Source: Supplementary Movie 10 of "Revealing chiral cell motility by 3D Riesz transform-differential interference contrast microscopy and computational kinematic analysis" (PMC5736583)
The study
The authors develop label-free 3D imaging, converting differential interference contrast (DIC) images into intensity images (RT-DIC), with computational motion analysis, and apply them to mouse neurons and the amoeba Dictyostelium discoideum.

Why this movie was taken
It shows long-term tracking of single starved Dictyostelium cells (axenic AX2 strain, no treatment beyond starvation) in phosphate buffer on a 2D glass surface, at low density (10^4 cells per cm2, culture #1). Single panel, black background: cell bodies are not shown. Each coloured dot is the tracked position of one cell, segmented from RT-DIC images; its tail is its path over 20 min. Colours only distinguish cells; they are not a fluorescent marker or a measurement. Stitched field about 3.1 × 3.1 mm, ×10 lens, one image every 30 s, 3-12 h after starvation, played at 900× speed. Scale bar 500 µm. The printed clock (ending near 17 min 57 s) seems to advance 1 s per 30 s image, so it does not show real time.

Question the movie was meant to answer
How do individual cells move over the surface during these hours, and what shapes do their paths take?

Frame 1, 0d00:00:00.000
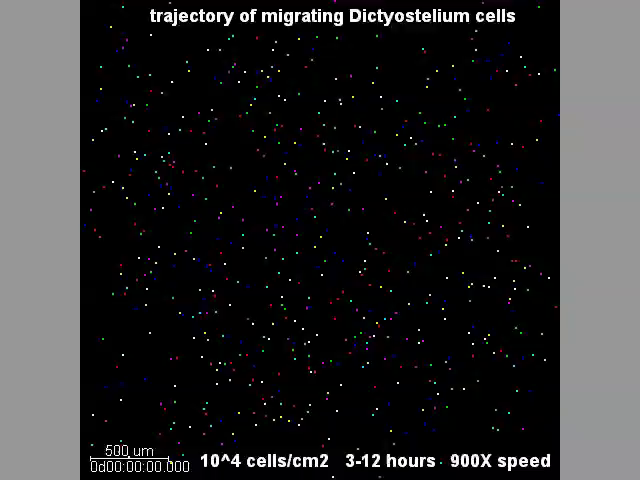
These are Dictyostelium amoebae about 3 h into starvation, crawling alone on glass in nutrient-free buffer. Each cell is known to move by pushing out actin-filled pseudopods at its front while myosin II contracts its rear. Without an external cue, new pseudopods keep a heading for some minutes and then redirect it, giving a persistent random walk (in other work, persistence of about 9 min; PMC2358978). Starvation also starts development: in denser cultures, cells over the following hours build up cAMP receptors and adenylyl cyclase, relay cAMP pulses, and stream together into mounds. Here a tracked cell's nearest tracked neighbour averages about 60 µm away, a few cell lengths. In other submerged cultures, cells below about 2 × 10^4/cm2 did not aggregate without added density factors (PMC6889452), so at 10^4 cells/cm2 strong relay is unlikely. The experiment therefore asks what paths single cells take when largely left to their own motility machinery, and whether any collective guidance still appears.

At the start, several hundred tracked cells lie scattered across the whole field with the spacing expected by chance, and no streams or aggregation centres. The cells appear as points without tails because tracking has only just begun, so this frame cannot yet say which of them are moving, how fast, or in which direction.

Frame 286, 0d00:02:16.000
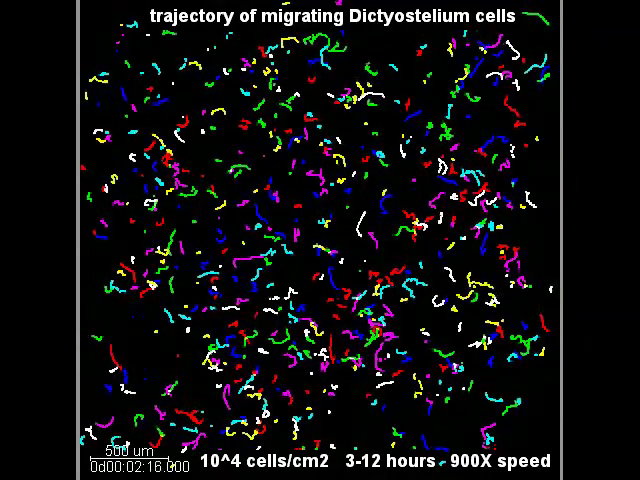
Most of the starved amoebae are now crawling independently, with no shared heading. By the background's timing, about 68 min have passed, so they are roughly 4 h into starvation. The typical tracked cell moves at about 5 µm/min but ends only 60-70 µm from where it was 20 min earlier, while the fastest get 150-200 µm away, up to roughly 10 µm/min.

Paths are mostly arcs, hooks and zigzags. In other work, such paths come from pseudopods that split near the existing front, alternately to the left and right, preserving polarity while steering it; pseudopods formed elsewhere on the cell make the sharp turns (PMC2920832). The gentle arcs and sharp kinks here fit that picture, although pseudopods are not shown. Roughly a fifth of the tracked objects have stayed in place for the whole hour, so a minority are resting, or are not motile cells.

Neighbours head different ways and crowded patches show crossing tracks rather than a common centre, so no cAMP-guided streaming is evident yet.

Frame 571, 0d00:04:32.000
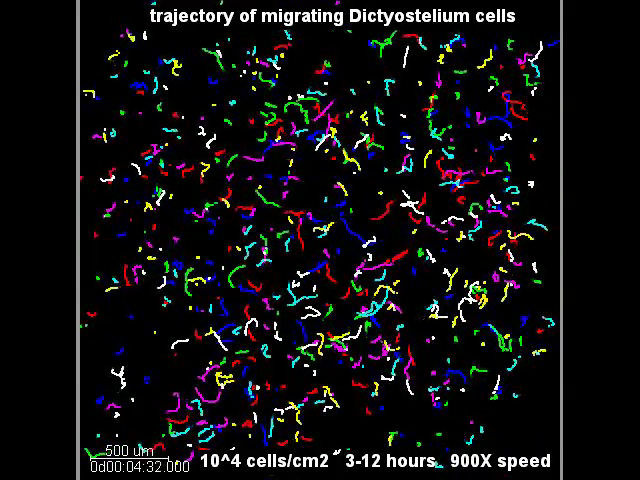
The starved amoebae, now about 5.3 h into starvation, are still exploring individually, and their motility has barely changed: the typical cell still ends about 70 µm from where it was 20 min before. Most paths remain hooks, arcs and kinks, but a few cells near the middle of the field cover roughly 140-180 µm in one smooth sweep. Such runs suggest one front stays dominant while myosin II and cortical tension suppress side pseudopods. In other work, prolonged starvation suppresses pseudopods that arise away from the front and so lengthens runs (PMC2729374), which could contribute, though variation between cells is enough to explain this.

The crowded knots mostly loosen: a dense tangle in the lower central region has largely spread out, while another forms toward the right edge, where several cells turn repeatedly in a small area. A few neighbours briefly share a course, perhaps by contact or local cAMP, perhaps by chance. Dense cultures often start streaming around this age, but no lasting centre has appeared here, consistent with weak relay at this density.

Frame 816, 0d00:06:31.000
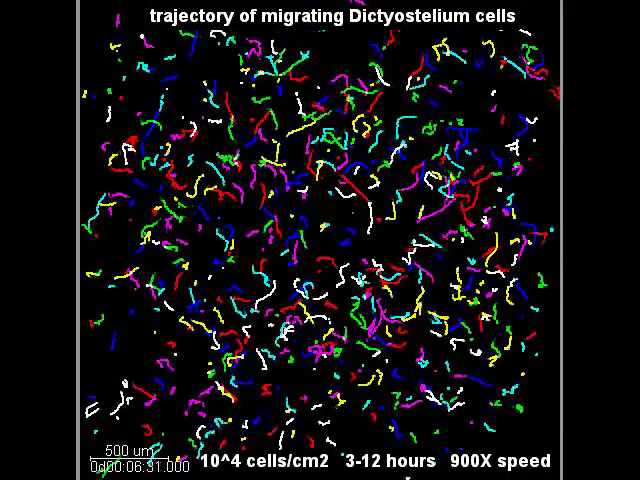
The amoebae, now about 6.3 h into starvation, are still dispersed but travel further, mainly because their paths have straightened. The typical 20 min displacement has risen from about 66 to 80 µm since the first hour, while speed rose only about 10%, to 5.5 µm/min; successive headings agree better, so each front is kept for longer. The longest smooth runs reach roughly 180-225 µm, or 9-11 µm/min. This fits other work in which starving cells suppress new pseudopods away from the front, and disperse over a much larger area between 3 and 7 h without extending more pseudopods (PMC2729374). Better tracking continuity could add to it.

Path shape still varies widely, with straight sweeps beside hooks and zigzags. A ring in the upper middle is not one circling cell: two tracks, both running downward, form its two sides.

The tangle near the right edge has broken into short separate tracks and dots, and new crossings have formed in the lower middle. These crowded patches thus look transient, and without shared headings or inward streams, cAMP relay remains unable, or too weak, to organise the population visibly.

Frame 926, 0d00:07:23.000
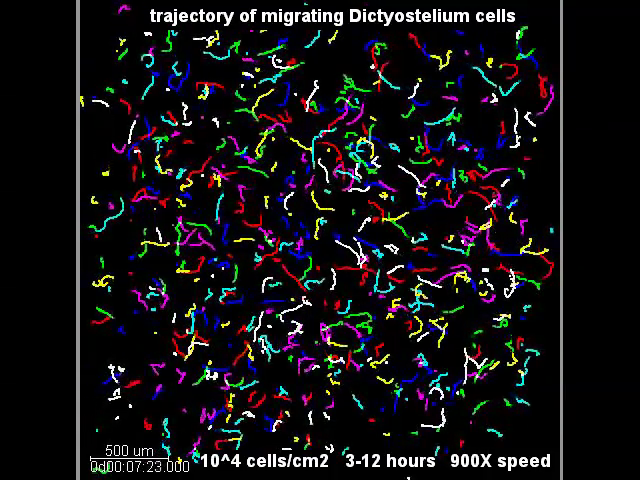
The amoebae, now about 6.7 h into starvation, are still exploring individually, and every 20 min path has been replaced since the last note. The fast, straight state is temporary: two cells making long runs in the middle of the field came close together, and their paths then shortened from the old ends, so both apparently slowed. Contact may have collapsed their dominant fronts, or their polarity may simply have lapsed.

Elsewhere other cells took up sweeping arcs of up to about 200 µm, so activity passes between cells with little general speed-up. Ring-like figures in the lower middle and to the left are each made by several cells that started in different places, so they do not show one cell circling. A perfectly straight sideways segment right of centre appeared all at once over about 130 µm, far faster than these cells crawl, so it is a tracking jump.

Just below the centre, several paths met and stayed crowded for about 10 min. Local cAMP or cell-cell adhesion could hold such a group, but cells beyond it have not turned inward, so it is probably a chance meeting, not an aggregation centre.

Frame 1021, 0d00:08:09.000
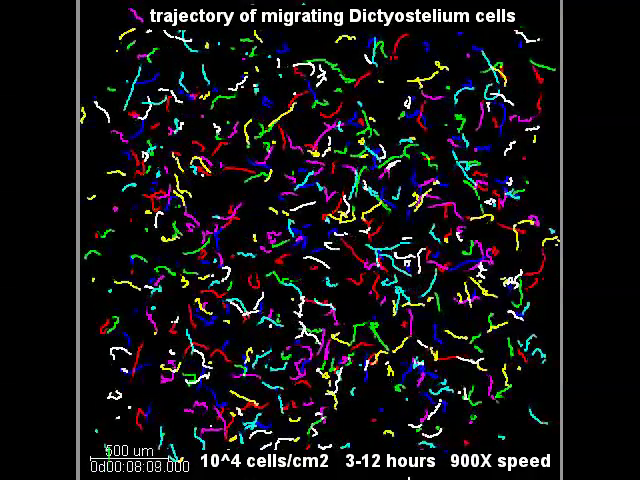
The amoebae, now about 7.1 h into starvation, are still exploring alone, and a few single runs are longer: one cell in the upper left leaves a nearly straight path of about 300 µm, around 15 µm/min, and one in the upper right about 230 µm. This fits continued strengthening of polarity, with about one tracked cell in ten now moving more than 150 µm in 20 min, but hooks and zigzags remain common.

Near the centre, what looks like a closing loop roughly 100 µm across is drawn by two cells, one turning clockwise and the other counterclockwise, so steering to one side was brief and differed between neighbours. In the lower middle, a tightly winding path gives way to a long outward run, as if competing pseudopods yielded to one dominant front.

The crowded group below centre has spread into separate tracks, supporting a chance meeting. New crossings to its right, and a few end-to-end paths lower down, could reflect brief following, but the surrounding cells keep unrelated headings. Streaming guided by cAMP is still not evident.

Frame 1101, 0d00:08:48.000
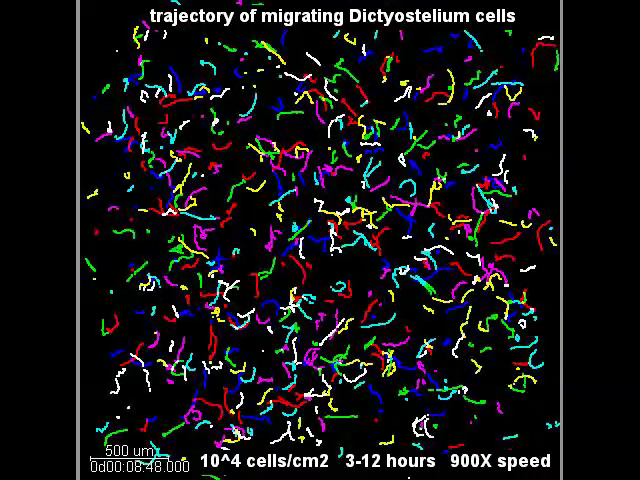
The amoebae, now about 7.4 h into starvation, have replaced almost every tail, and the individual straight runs in the upper left and upper right have ended, but the population moves as before: the typical 20 min displacement is still about 85 µm, with speed and straightness unchanged. Front dominance thus lapses within single cells while the gain of the previous hours is kept. Most cells now leave hooks and arcs, and the longest smooth runs are about 190 µm.

Right of centre, the crossing tracks separate, and one long arc sweeps downward out of them before its old end fades, suggesting a cell held one front for many minutes and then slowed. Nearby, two tracks lie side by side, from brief following or a tracker relabelling one cell. Above these, a single cell has bent clockwise through most of a circle about 100 µm across, so it kept one front while steering steadily to one side.

Star-like crossings appear in the same area and toward the right edge, but cells beyond them are not turning inward. They are probably chance encounters, with no visible cAMP-guided recruitment.

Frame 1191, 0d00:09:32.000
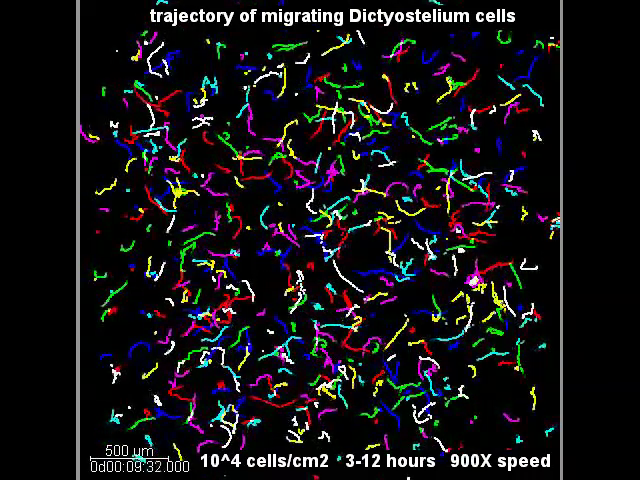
The amoebae, now about 7.8 h into starvation, mostly still roam alone, but one crowded spot toward the right edge has condensed instead of dispersing. The star-like crossing there has become a compact knot of overlapping short paths, probably several cells turning or held together within roughly 70-100 µm. My chance-encounter reading now looks less secure for this site. Cells of this age are known to express developmental adhesion proteins and secrete cAMP, so a small clump may be forming, although the tracker jumping between touching cells could exaggerate the star shape. A smaller, similar knot has formed in the upper left.

Recruitment remains unproven: a few paths touch the right-hand knot, but most neighbours keep unrelated headings and no stream leads in.

Elsewhere, one cell near the centre makes a smooth, gently curved run of about 250-300 µm, steadily advancing its front, while nearby cells wind tightly. Strong persistence thus still varies from cell to cell.

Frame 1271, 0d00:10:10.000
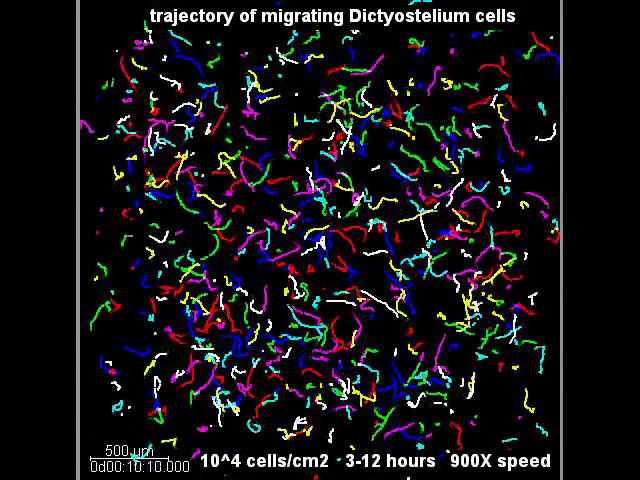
The amoebae, now about 8.1 h into starvation, have not built on the clumps seen 19 min ago. The compact knot toward the right edge lasted a few minutes, then broke up, and separate tracks and wide arcs now cross that area. The smaller upper-left knot also opened into longer paths. My suggestion that a small clump might be forming now looks unlikely: any adhesion or local cAMP there was too weak or brief to hold the cells, and tracker jumps may have exaggerated the knots.

Motility is otherwise similar but redistributed. The smooth run near the centre ended, while just below it another cell made a nearly straight run of about 300 µm toward the lower right. The cell beside it is going the opposite way, so the two are moving apart, not following. Left of centre, one path lengthened into a broad curve. Below the centre, an open ring is formed by two cells, one heading up one side and one down the other, so no single cell circled there.

New star-like crossings lie in the lower left and lower right of centre, but surrounding cells are not converging on them.

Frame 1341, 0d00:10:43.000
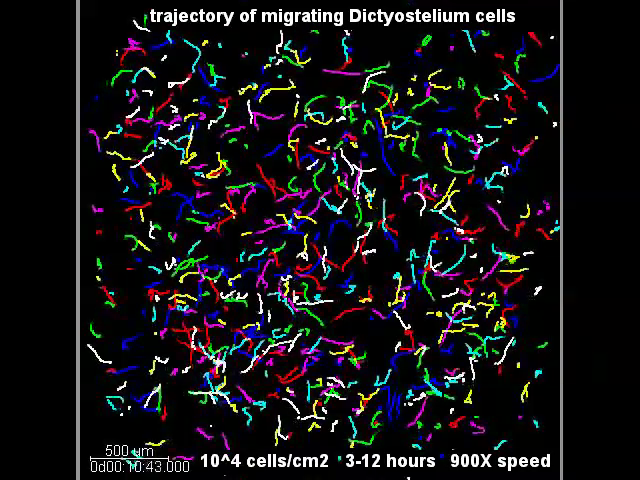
The amoebae, now about 8.4 h into starvation, still search individually, with paths similar in length to those 16 min ago. Below the centre, the cell making the nearly straight run slowed, its path shortening behind a front that kept heading away. Its neighbour kept advancing in the opposite direction at about 6 µm/min, close to the population's typical speed; its path is conspicuous because it is straight, not because the cell is fast.

Just below them, the ring came apart as its two cells moved on. The one that had climbed its left side rounded the top clockwise and then ran on along a much flatter arc, so its one-sided steering relaxed while a leading front persisted, as expected if pseudopod placement sets direction from within.

The star-like crossing right of centre tightened briefly and then opened, again without recruiting neighbours. Slightly above the centre, several short paths now line up end to end, which could be head-to-tail following, chance, or one cell relabelled by the tracker. Surrounding headings remain mixed, so this is not yet evidence of cAMP-guided streaming.

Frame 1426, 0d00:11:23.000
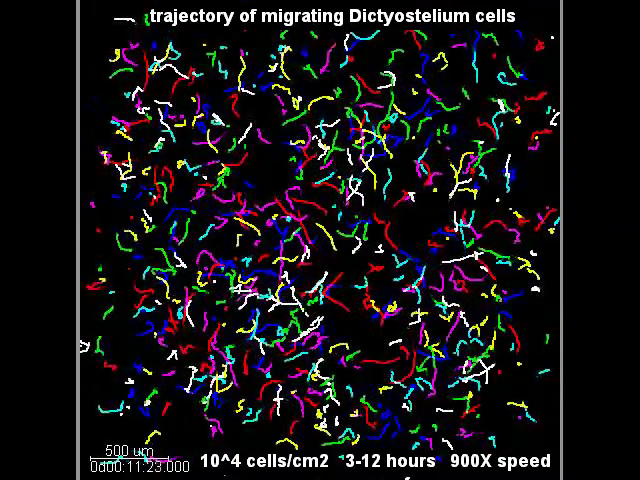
The amoebae, now about 8.7 h into starvation, still roam individually, and this 20 min interval has renewed every tail. The end-to-end paths just above the centre did not grow into a stream: they lengthened into a branching set of tracks, then separated into shorter crossing paths. Head-to-tail following, if it occurred there, was brief.

Right of centre, the wide arc faded as its cell slowed or its track was lost. Close by, another cell made a nearly straight run of about 250 µm, so front dominance again passes from cell to cell.

Just below and right of the centre, a few cells tightened their paths into a small winding knot that lasted roughly 10 min. Contact or repeated pseudopod switching could hold them there, but neighbours are not turning inward.

Open patches a few hundred micrometres wide now stand out. Random dispersal can leave such gaps, and cells have since tracked along and into the one right of centre, so they are not good evidence of cAMP-driven clearing toward a centre.

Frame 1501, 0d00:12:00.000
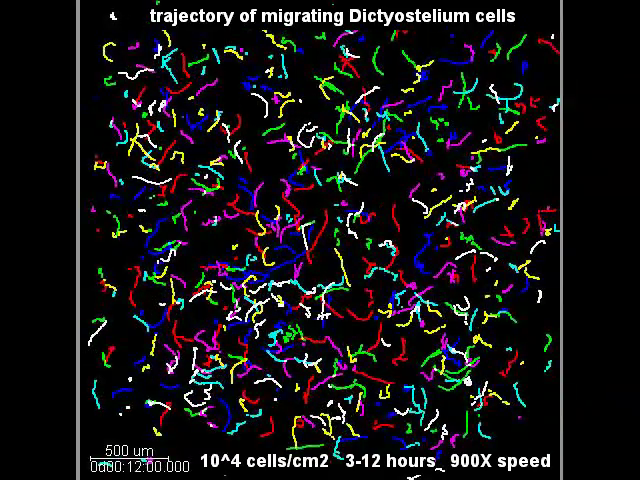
The amoebae, now about 9 h into starvation, still roam individually, and cells are now running into the open patches, which supports chance gaps rather than clearing. Near the centre, one cell held a steady downward heading for most of the interval, its nearly straight 20 min path growing to about 240 µm. A second cell crossed into the gap below it and then curved, so its front turned without being lost.

The winding knot below and right of centre loosened within about 10 min, like earlier ones. To its left, another tight scribble roughly 100 µm across is more durable: it filled in over the first 15-20 min and was still present at the end, about 35 min in all, and it keeps being redrawn within the same small area. Repeated pseudopod switching or contact could hold cells there, or the tracker may be jumping between neighbours, but no streams lead in.

Just left of and below the centre, several paths now join end to end, which could reflect brief following, but cells on either side keep unrelated headings. A new six-armed star in the upper right shows no recruitment and may be tracker switching between close cells. Visible cAMP-guided streaming is still absent.

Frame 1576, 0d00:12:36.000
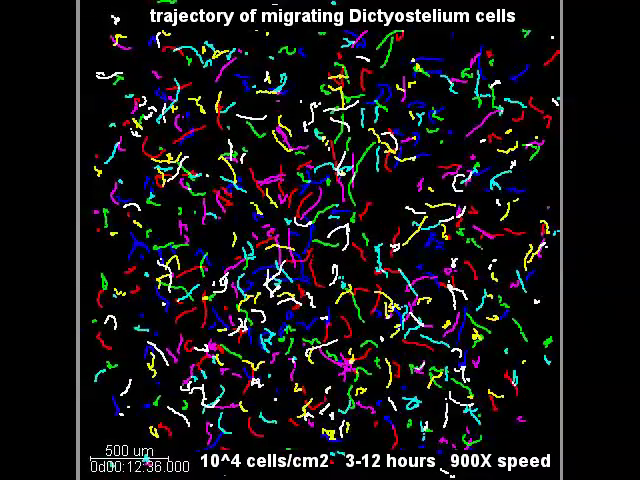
The amoebae, now about 9.3 h into starvation, still move mainly as individuals, and nearly every 20 min path has been renewed. The end-to-end paths left of and below the centre broke into short, winding tracks, so any following there was brief. The cell with the steady downward heading slowed or was lost, its path shrinking away.

Above the centre, several paths lined up over roughly 1 mm and stayed so for about 10 min. Head-to-tail following guided by cAMP could do this, but neighbours keep unrelated headings, and the straightest segments could be mislinks or stitching effects. Beside them, one cell extended a long, gently bending path toward the centre, keeping its front dominant, unless two tracks are joined.

The scribble in the lower middle has loosened and the upper-right star is gone, but a new star to the lower right of that scribble has tightened over about 10 min. Cells there may be touching or switching pseudopods repeatedly, or the tracker may be jumping between them; with no inward streams, it is not yet an aggregation centre.

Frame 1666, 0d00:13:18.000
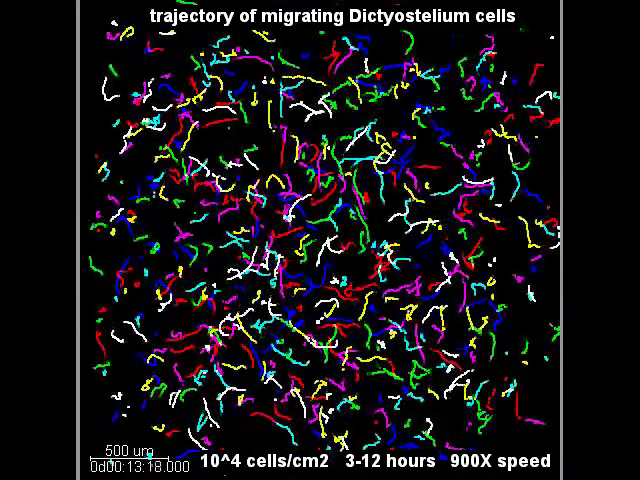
The amoebae, now about 9.7 h into starvation, still show no lasting collective guidance. The roughly 1 mm alignment above the centre broke into short paths with mixed headings, which weakens cAMP-guided following as its cause. The lower-middle star opened into a diagonal path within about 10 min, then disappeared, so no aggregation centre formed.

The long, gently bending path near the centre is partly two tracks joined, but its lower part is one cell that held a single front for about 280 µm in 20 min, around 14 µm/min, before slowing. A second cell runs alongside in the same direction, perhaps a follower, but a lone pair is not a stream.

Just below, a few cells barely moved throughout, while right of them others wound tightly for about 10 min. Neighbours sharing the same buffer thus behave differently, suggesting that each cell's own polarity and chance contacts matter most. Long runs have nevertheless become more common: about one tracked cell in seven now moves more than 150 µm in 20 min, against one in ten at about 7 h. Another end-to-end chain lies below and left of the centre, but surrounding cells are not joining it.

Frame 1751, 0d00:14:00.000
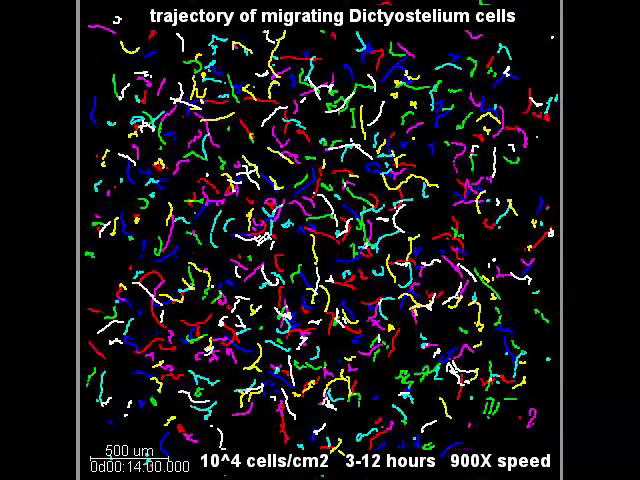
The amoebae, now about 10 h into starvation, still search individually, with path lengths and shapes much as before despite nearly complete renewal of the tails. The chain below and left of the centre broke into short, mixed tracks, and the exceptionally long run past the centre faded, so neither following nor front dominance lasted there.

Just below the centre, a cell made a nearly straight vertical run of about 200 µm, at 10 µm/min, and a second path then joined its end, giving a line of roughly 400 µm. That could be one cell following another, or one cell relabelled by the tracker, but neighbours are not joining. In the lower middle, a ring about 150 µm across is assembled from several tracks with different headings, so it does not show one cell steering round.

One branching scribble, right of this ring, persisted and widened throughout. Because it mostly keeps one track identity, I suspect tracker jumps between close cells, though local contact could hold them there. No streams enter it, so even at this late age the movie shows no aggregation centre.

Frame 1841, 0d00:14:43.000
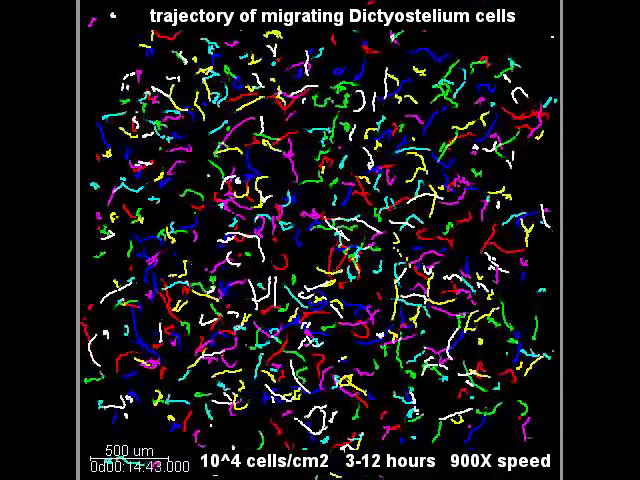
The amoebae, now about 10.4 h into starvation, remain dispersed solitary crawlers, and nearly every 20 min path has been renewed without a clear rise in typical length or a shared heading. The roughly 400 µm line below the centre broke up early, so any following there was brief.

In the lower middle the earlier ring faded, and a nearly closed loop roughly 150-180 µm across took shape over about 10 min. One cell did not draw it: three tracks form its sides, one running down to the lower right, one upward and one across the top, and they came together only as each advanced. Closed figures like this therefore arise by chance where paths are crowded, and are poor evidence for circling.

The branching scribble to the right of the old ring fragmented, which rules out a lasting clump. Other crossings tightened right of the centre and near the upper right edge, the latter for about 15 min; local contact or tracker switching could explain both. Surrounding cells keep mixed headings, so cAMP-guided recruitment is still not visible.

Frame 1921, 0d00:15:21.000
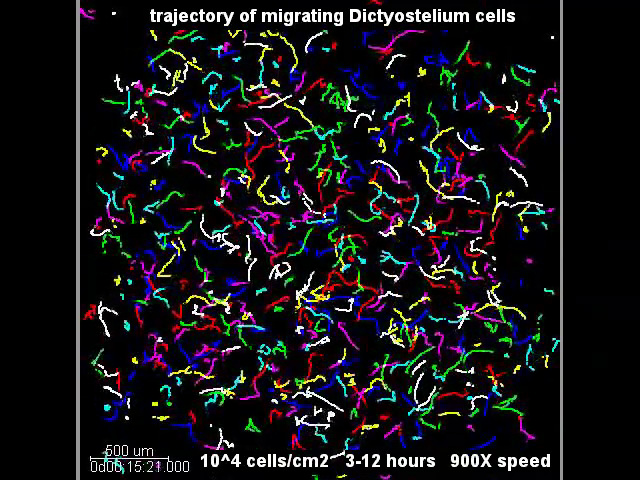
The amoebae, now about 10.7 h into starvation, still search as separate cells, and almost all their 20 min paths have been renewed without a clear change in length. The near-closed loop in the lower middle broke into straighter pieces as the cells that formed it went their own ways. Left of centre, side-by-side paths gave way to a tighter loop just under 100 µm across, and this one does belong to a single cell: its path runs counterclockwise round the loop in order. Repeatedly placing pseudopods on the same side of the front would produce it, with no need for an external cue.

Just below the centre, several paths fanned from one spot for about 10 min, then shortened. Cells may have met and repolarised there, or the tracker may have switched between them. The crossing near the upper right edge also dispersed, supporting a brief encounter.

To the lower right of centre, a few curved paths run nearly parallel, perhaps through local following or by chance. Their neighbours keep mixed headings, so cAMP-guided streaming is still not evident.

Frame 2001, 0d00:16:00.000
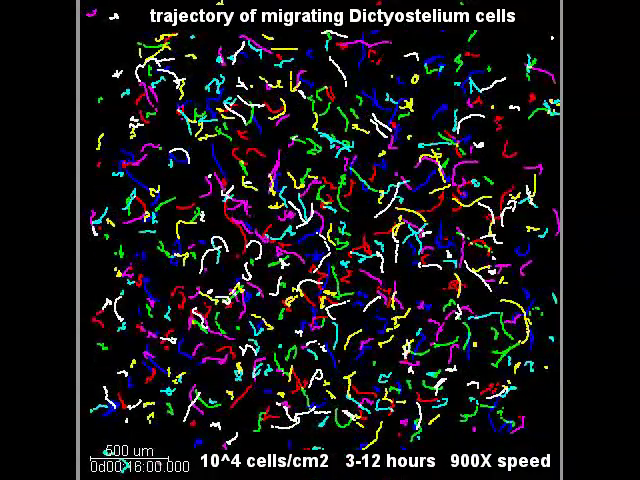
The amoebae, now about 11 h into starvation, still travel as separate cells, and nearly every 20 min path has been renewed without a shared heading or a clear rise in length. Left of centre, the cell winding the tight loop left it within about 10 min on a meandering path, so its one-sided steering lapsed while it stayed motile. Above and left of the centre, another cell ran almost straight downward, its path reaching roughly 350 µm before shortening from the old end; one front probably dominated, then weakened.

The near-parallel paths to the lower right faded and the fan below the centre broke up, so neither became a stream. Near the right edge, a broad arc is made by two tracks head to tail, both curving the same way: the rear one has reached the place where the front one began about 15 min earlier. That could be one cell following another's path, or chance. A few paths meet in a V just above and left of the centre, but neighbours are not turning toward it. Even late in the recording, visible cAMP-guided recruitment is absent.

